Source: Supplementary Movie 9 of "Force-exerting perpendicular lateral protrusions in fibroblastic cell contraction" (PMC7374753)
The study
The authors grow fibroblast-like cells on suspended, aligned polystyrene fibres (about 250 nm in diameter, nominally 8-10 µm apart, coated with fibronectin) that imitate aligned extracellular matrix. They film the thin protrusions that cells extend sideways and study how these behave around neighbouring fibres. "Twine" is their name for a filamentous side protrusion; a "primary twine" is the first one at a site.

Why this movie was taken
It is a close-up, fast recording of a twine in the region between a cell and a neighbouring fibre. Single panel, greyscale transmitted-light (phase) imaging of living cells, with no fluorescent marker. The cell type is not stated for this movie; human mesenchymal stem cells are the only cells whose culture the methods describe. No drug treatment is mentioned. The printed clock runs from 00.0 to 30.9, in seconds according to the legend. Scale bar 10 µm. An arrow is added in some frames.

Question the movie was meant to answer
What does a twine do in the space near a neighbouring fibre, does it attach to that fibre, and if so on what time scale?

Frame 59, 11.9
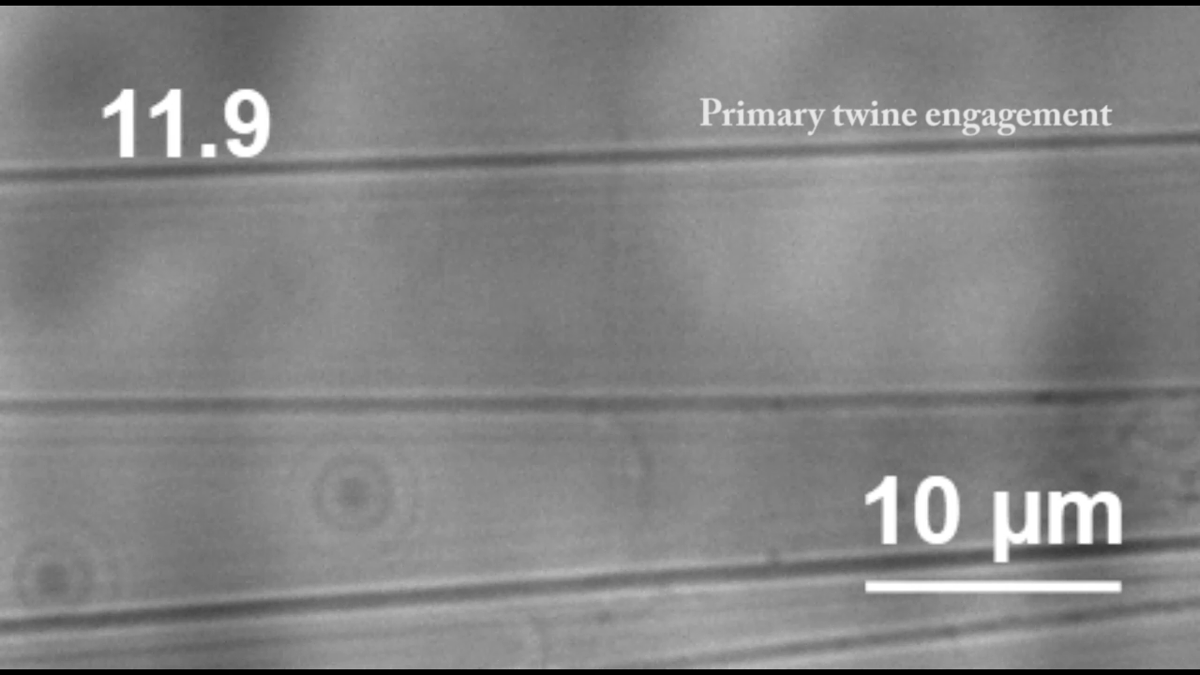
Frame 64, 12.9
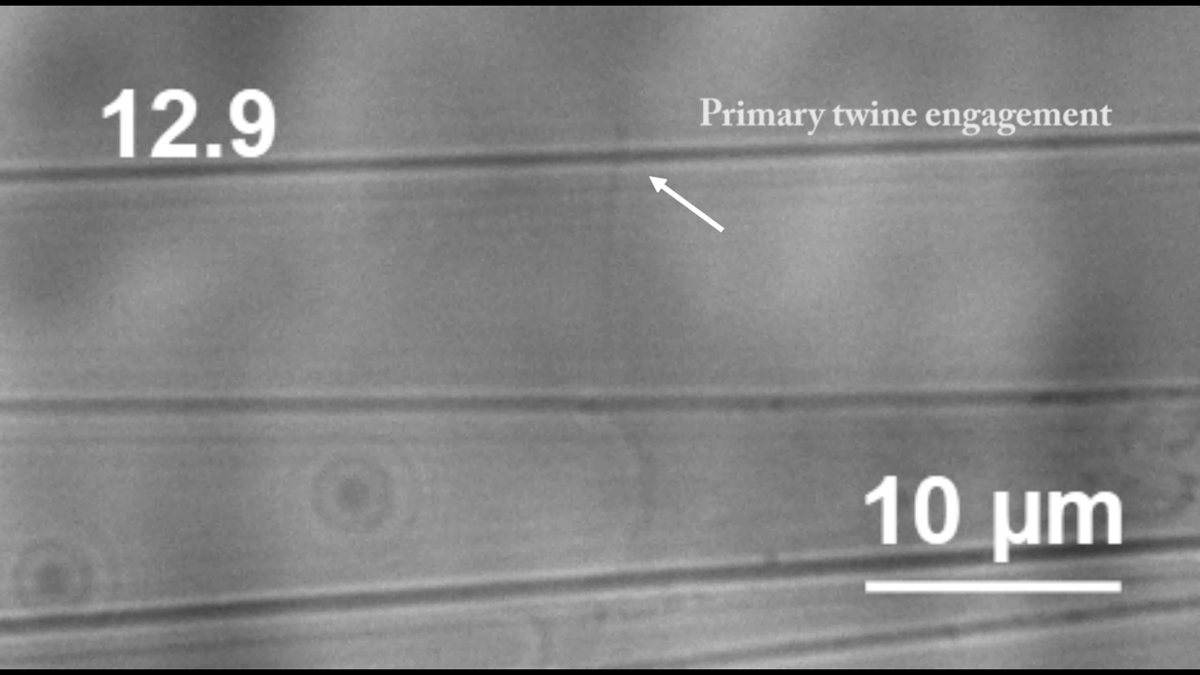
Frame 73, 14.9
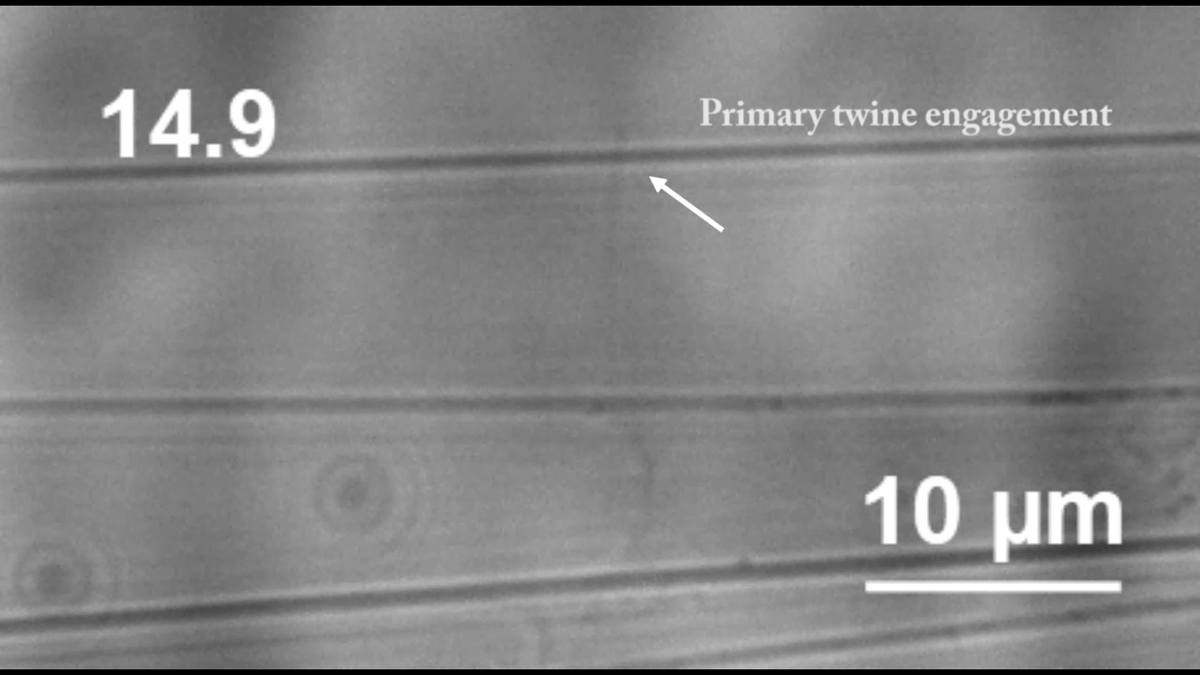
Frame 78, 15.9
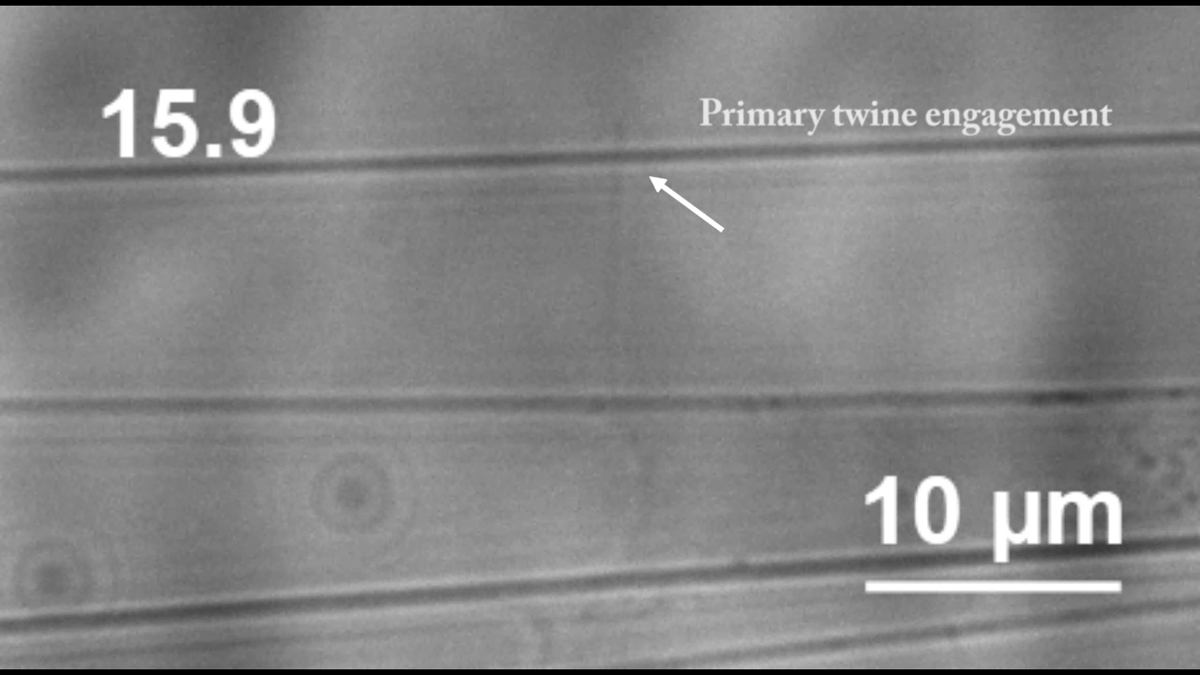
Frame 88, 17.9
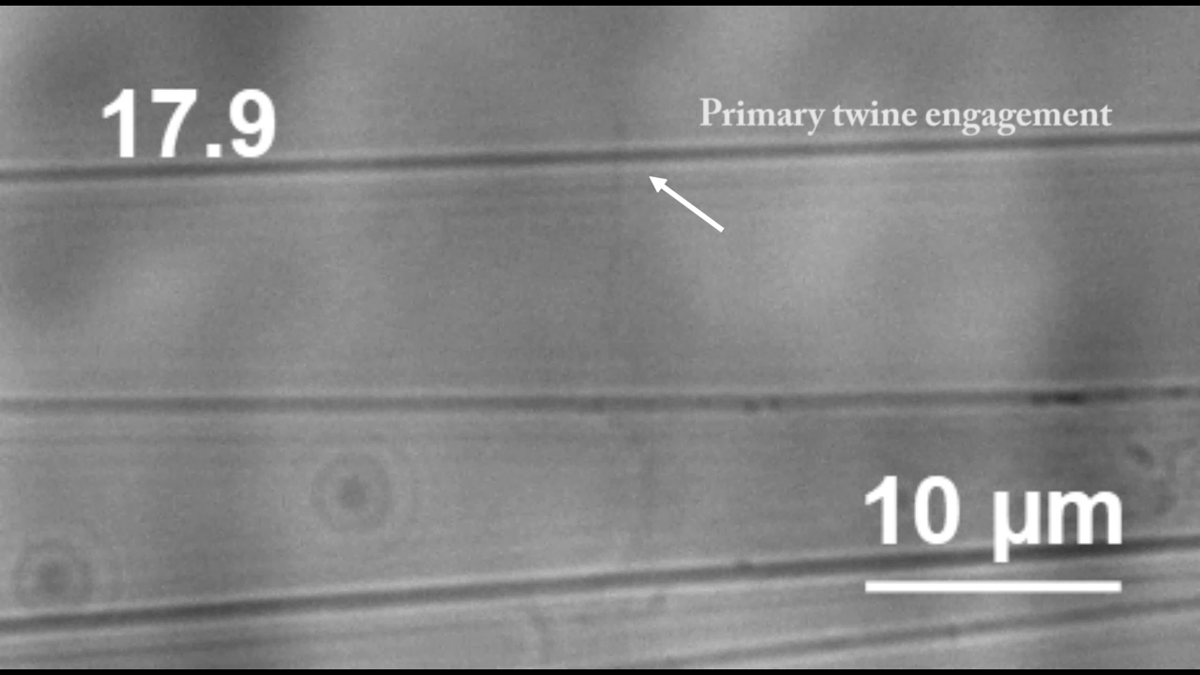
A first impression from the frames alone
The neighbouring fibre holds the twine by the side of its shaft while the tip stays free and pivots. Frames: from 11.9 the crossing stays within about 0.3 µm, while 1-2 µm of shaft continues beyond the fibre. That piece leans slightly toward the cell side near 23.9-24.9 and about 20° the other way at 29.9-30.9. Known: filopodial adhesion is often described at the tip, with integrins carried there, although shaft adhesions also occur. Inference: adhesion competence along the shaft would greatly enlarge the target a sweeping twine presents to a thin fibre. The overhang is faint and its angle is near the limit of detection until the end.

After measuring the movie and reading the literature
A cell filament's free end swings past a fibre
In two of two close-up movies where a thin cell filament reaches a neighbouring fibre, a free end extends beyond the fibre and changes angle about the crossing, but the movies do not show whether the fibre first caught the filament by its side or near its tip.

The test that matters most, whether the fibre first catches the filament by its side or near its tip, did not support the side. Before the filament stops, its end is resolved only 0.4-0.8 µm beyond the fibre; farther bands are blank, and the next appears only afterwards. Contact near the tip followed by growth fits as well. In Movie 10 the shaft's line already met the fibre at a steady place before any overhang appeared, so steadiness there proves nothing about capture. Adhesion markers, depth and uncoated fibres are not available.

What is seen is narrower. The main movie follows one filament in 31 distinct images. It swings about 1.5 µm per second along the fibre and then stops, with the crossing afterwards spread over 0.5 µm. A piece lies beyond the fibre, faint at first, about 2 µm long at the end. It bends 14-20° to the left in the last 2 of 20 images, with the bend at the fibre and well outside the noise. The earlier lean to the right is weak: hardly better than a straight line, and its fitted bend is not at the fibre.

Movie 10 is the only other opened movie that could show this, and it does. Its overhang first turns one way, from +17° to -7°, then folds the other way to about 70° about a base that stays within about 0.6 µm up to frame 346, and is then no longer separable from the fibre. By the on-screen clock the fold takes about 42 s, my conversion. Three coarse movies and one ruffle movie could not test it.

So in 2 of 2 resolvable events the contact lies behind the tip once engaged and the free piece turns about it. Its cause is untested: stickiness, integrin adhesion, drag and active bending remain open, and the idea that the shaft enlarges the capture target is inference.

The paper already has the core. Fig. 2c marks the overhang in this movie, the text reports growth with a maintained attachment point, Fig. 3A draws the end bent along the fibre, and its Example 2 shows another overhang. Outside it, fibroblast filopodia on fibronectin-coated glass show adhesions with a free, bending distal section (PMC4167701). The remainder is a measured fold, complete in one event. Many captures filmed in depth with a paxillin marker would settle both questions.

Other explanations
1. The tip region contacts first and growth past the contact makes the overhang (the source legend says 'twine growth after engagement'): for, end at most 0.8 µm beyond before the stop and about 2 µm later; against, the end seems already slightly past the fibre at frame 54. 0.45, level with side capture.
2. Overlap at another height without contact: for, no depth information, and the Movie 10 crossing was steady before the overhang; against, sideways motion stops in the main movie and both filaments bend at the fibre. 0.12.
3. Separate strand: against, roughly collinear with the shaft for most of the main movie and appears on arrival; Movie 10 shows about 25° of kink from early on. 0.05.
4. Fringe or compression artefact: against, perpendicular to the fibre, absent early, tilts beyond noise. 0.03.
5. Cause of the swing (thermal, drag, active twist, adhesive zippering): not separable. Tilt in both directions in both movies speaks against a one-way mechanism; the long one-way fold in Movie 10 speaks against pure jitter.

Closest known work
PMC7374753 (source, opened): same overhang, maintained attachment point and bent end in a cartoon; no measured pivot found.
PMC4167701 (opened, passages): nearest outside paper. Fibroblast filopodia on fibronectin-coated glass; where the filopodium has a non-adherent distal section, that section bends, moves sideways or is recycled while the adhesion behind it keeps its growth behaviour. Same arrangement, with integrin shown; differs in flat substrate and slower time scale. Left as new: only the measured hinge-like fold on a suspended fibre.
PMC10497540 (opened, passages): leading edges coil around fibres; different geometry.
Abstract only: PMC8960877 (filopodia rotate and twist), PMC5478281 (axon shafts zipper), PMC6345628 (adhesion proteins at tips, shafts or shaft subdomains), PMC8456781 (active integrins at filopodia tips).

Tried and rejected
My first statement that the end was '0.8 µm or more' past the fibre at capture is withdrawn. Using the steady crossing in Movie 10 as proof of capture is withdrawn. A wide-angle shaft fit locked onto the drawn arrow (-50°) and was replaced. Movie 10 shaft fits at frames 181-271 locked on the label. Ray fits there before frame 121 and after about 436 have no reliable line; the fitted base moves by up to 22 px at frames 361-436 as the overhang curves. Tip length is too noisy for a growth rate. Searches for shaft capture or zippering on fibres gave no direct match.

